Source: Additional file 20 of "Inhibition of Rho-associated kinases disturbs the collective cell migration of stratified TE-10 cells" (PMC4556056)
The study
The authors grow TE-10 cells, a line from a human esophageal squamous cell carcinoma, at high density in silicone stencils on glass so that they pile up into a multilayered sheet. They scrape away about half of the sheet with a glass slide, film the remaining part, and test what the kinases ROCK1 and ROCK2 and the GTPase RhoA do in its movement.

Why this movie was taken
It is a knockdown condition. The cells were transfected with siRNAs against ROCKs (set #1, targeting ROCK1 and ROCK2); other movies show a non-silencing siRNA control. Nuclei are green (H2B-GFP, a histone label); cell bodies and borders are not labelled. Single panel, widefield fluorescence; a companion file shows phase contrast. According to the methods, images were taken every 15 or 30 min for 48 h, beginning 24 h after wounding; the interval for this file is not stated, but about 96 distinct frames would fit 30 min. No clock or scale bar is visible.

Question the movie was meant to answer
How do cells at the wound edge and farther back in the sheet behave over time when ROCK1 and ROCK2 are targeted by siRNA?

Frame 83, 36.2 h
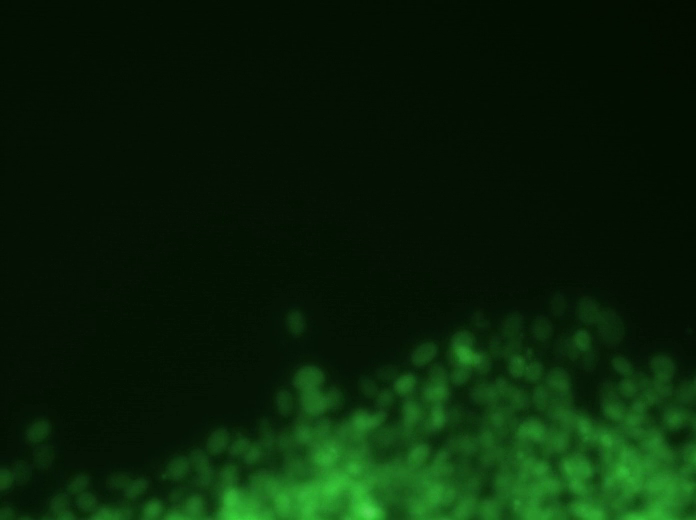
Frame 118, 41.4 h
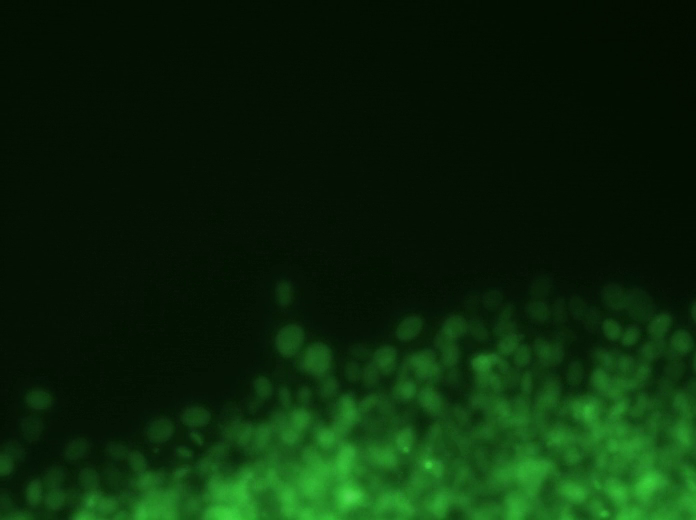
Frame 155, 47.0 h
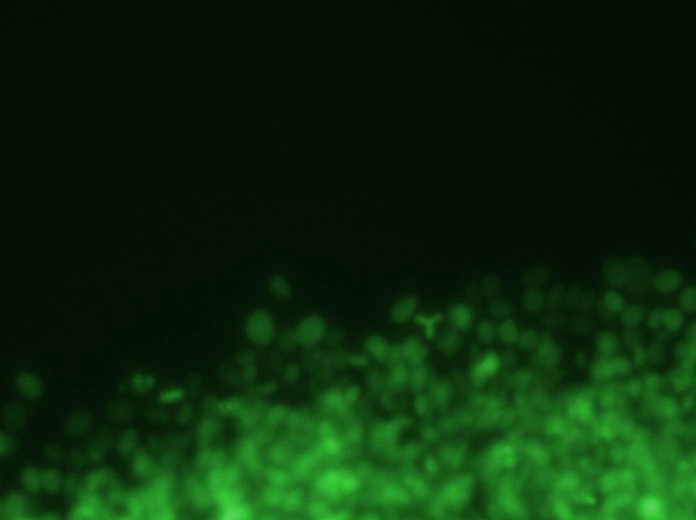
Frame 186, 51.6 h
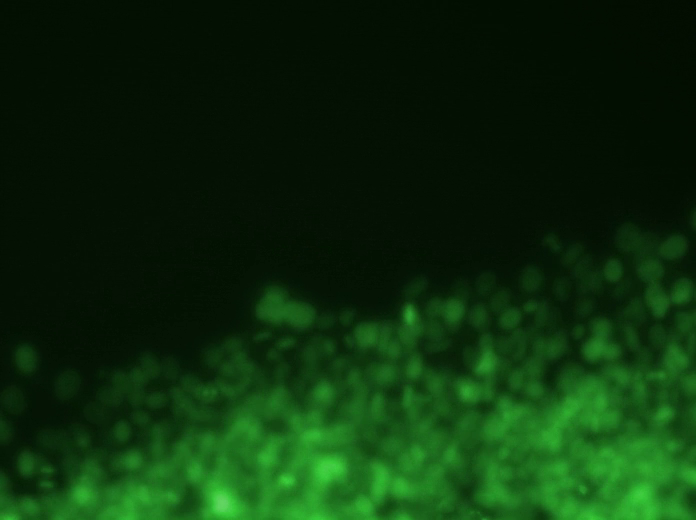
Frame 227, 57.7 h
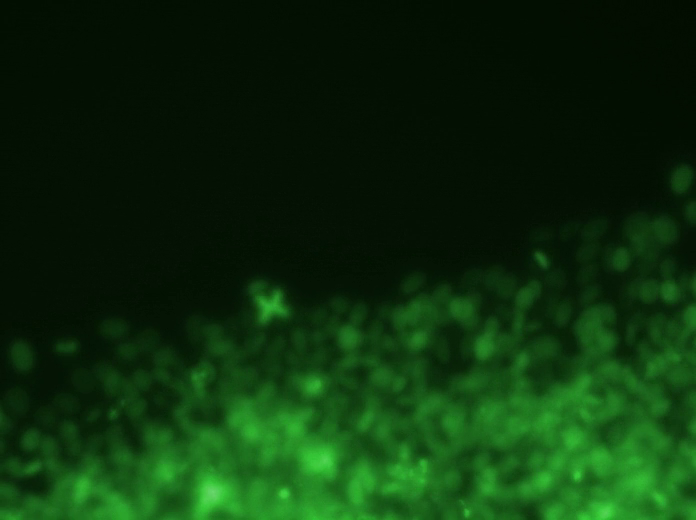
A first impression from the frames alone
Two large nuclei part, come back together, and enter one four-armed mitosis that separates into four masses. Seen: two oversized nuclei separate (about 40-47 h), move back together (about 48-52 h), and stay pressed together for about 4 h. They then condense as one star and four-armed cross (56.6-58.1 h), which becomes four masses by 58.7-59.6 h. According to the notes, phase contrast shows one very large rounded cell around them. Established: a binucleate cell with doubled centrosomes can build a multipolar spindle, and ROCK loss can impair cytokinesis. Inference: this was one binucleate cell in which both nuclei entered mitosis together. Its origin (failed cytokinesis, fusion, or existing tumour instability) predates the movie. A giant edge cell in the non-silencing control also divides multipolarly, so a ROCK cause is not shown.

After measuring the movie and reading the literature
Two-nucleus cancer cell divides once, into four
At the edge of a cancer-cell sheet treated with ROCK siRNAs, one giant cell with two large nuclei lets them drift apart and back together, then both enter a single cross-shaped division that splits the DNA into four; cells in two control movies also bring two or more large nuclei into one condensed figure, so the siRNA need not be the cause.

Limits first: this is one cell. There is no membrane, centrosome or spindle label, so a shared cytoplasm before rounding and a multipolar spindle are inferred, and a role for ROCK is untested.

The event itself is real. Two oversized nuclei sit at the tip of a bump in the sheet margin. From about 39 to 41 h they slide apart from a touching position. Near 47 h their centres are about 50 pixels apart, roughly 1.5 nuclear diameters, and by 52 h they touch again at 24 pixels. They stay pressed together for over 4 h. Between two successive distinct images, near 56.6 h, both outlines vanish and one bright star appears. It becomes a four-armed cross and, by 58.7 h, four masses. Images are 30 minutes apart, so the figure is seen in several independent images. Histone signal of the cluster is similar before and during condensation (about 1255 against 1195-1282). This is only supporting evidence: the separated nuclei summed to 20-25% less, and later values rise as the mask takes in neighbours.

The phase-contrast companion is the stronger test of cell number. No border is seen between the nuclei beforehand, though flat borders are hard to see. Then one edge pulls in and a single large rounded cell surrounds the whole cross, with the small front cell as a separate rim. The large cell becomes lobed and flattens again. Two overlapping divisions would not give this. Late fusion of two cells is not excluded, but nothing suggests it. The reader's reading, one binucleate cell whose nuclei entered mitosis together, is supported.

It is not confined to the knockdown. In the non-silencing control, adjoining large nuclei are replaced within one interval by a single condensed mass that becomes three-armed and then apparently three masses. In the vehicle control, two adjoining large nuclei collapse into one mass that never visibly divides. Joint entry was thus seen in 2 of 4 other nuclear movies; the complete sequence, including parting and return, in none. Other multipolar figures occur with RhoA siRNA, Y27632 and in a second cell here. These are examples, not rates.

The paper counts mitoses but, in the passages read and in Figs 5 and 6, does not describe binucleate or multipolar cells. The process is well known: binucleate cancer cells commonly form three- or four-poled spindles, untreated oesophageal squamous lines show 6-8% multipolar mitoses, and a histone-labelled one-to-four division has been filmed. Only the parting and regathering found no match, in one search. It is a clear example of a known kind of division.

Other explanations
Two neighbouring cells dividing at once in projection (about 3%): expects two plates or two rounded outlines; one cross and one rounded outline seen. Two cells that fused during the film between about f186 and f218 (about 5%): would explain part-then-join; cannot be excluded without a membrane label; no vanishing border was seen and the nuclei were already touching from about f52. Small front cell also contributed DNA (about 2%): its nucleus stays visible beside the cross and its body is a separate rim, f224-f240. Apoptotic condensation (<1%): against ordered four-way separation, respreading and decondensation. Splice, display or drift (<1%): both channels agree and neighbours are continuous. Cause of the binucleate state: ROCK loss (about 15%) against pre-existing tumour polyploidy (about 85%); these are judgements, since one cell cannot decide.

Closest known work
Nearest opened: PMC4773363 (whole text): H2B-GFP thyroid cancer cell filmed dividing one-to-four, all daughters alive, one becoming binucleate; the mother is not reported as binucleate. PMC6721694 (passages): live imaging; polyploid cells from cytokinesis failure or fusion divide multipolarly more often than bipolarly; cites 97% of binuclear HeLa cells forming tri- or tetrapolar spindles with three or four daughters, the same process. PMC5355243 (passages): binucleated cells followed live into multipolar mitosis; incomplete multipolar mitosis also gives binucleated cells. PMC3094318 (passages): 6.3-7.7% multipolar mitoses in untreated oesophageal squamous lines Kyse-410 and OE21, not TE-10. PMC10185344 (passages): siROCK gives multinucleation and ROCK inhibition gives binucleation and multipolar spindles, in BRCA2-deficient cells. PMC3208627 (abstract only): p53 loss increases multipolar mitosis in tetraploid cells. Left as different: the setting (margin of a stratified migrating sheet of TE-10) and, in one cell, nuclei parting and returning over hours.

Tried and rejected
Automatic segmentation merges the pair with the small front cell after contact, and with the sheet at low thresholds; those values were not used, and f124-f145 distances were downgraded. Signal conservation was downgraded from proof to compatible. Tracing the four products: visible to about f248, then lost among other nuclei; sealing, re-fusion or death undetermined. The bright compact body at f282-f310 could be the small front cell or a product. No rates were compared between conditions: single fields and sampled frames. The siRNA-control phase movie could not be opened. One search for nuclear part-and-return in binucleate cells found no match, weak evidence.

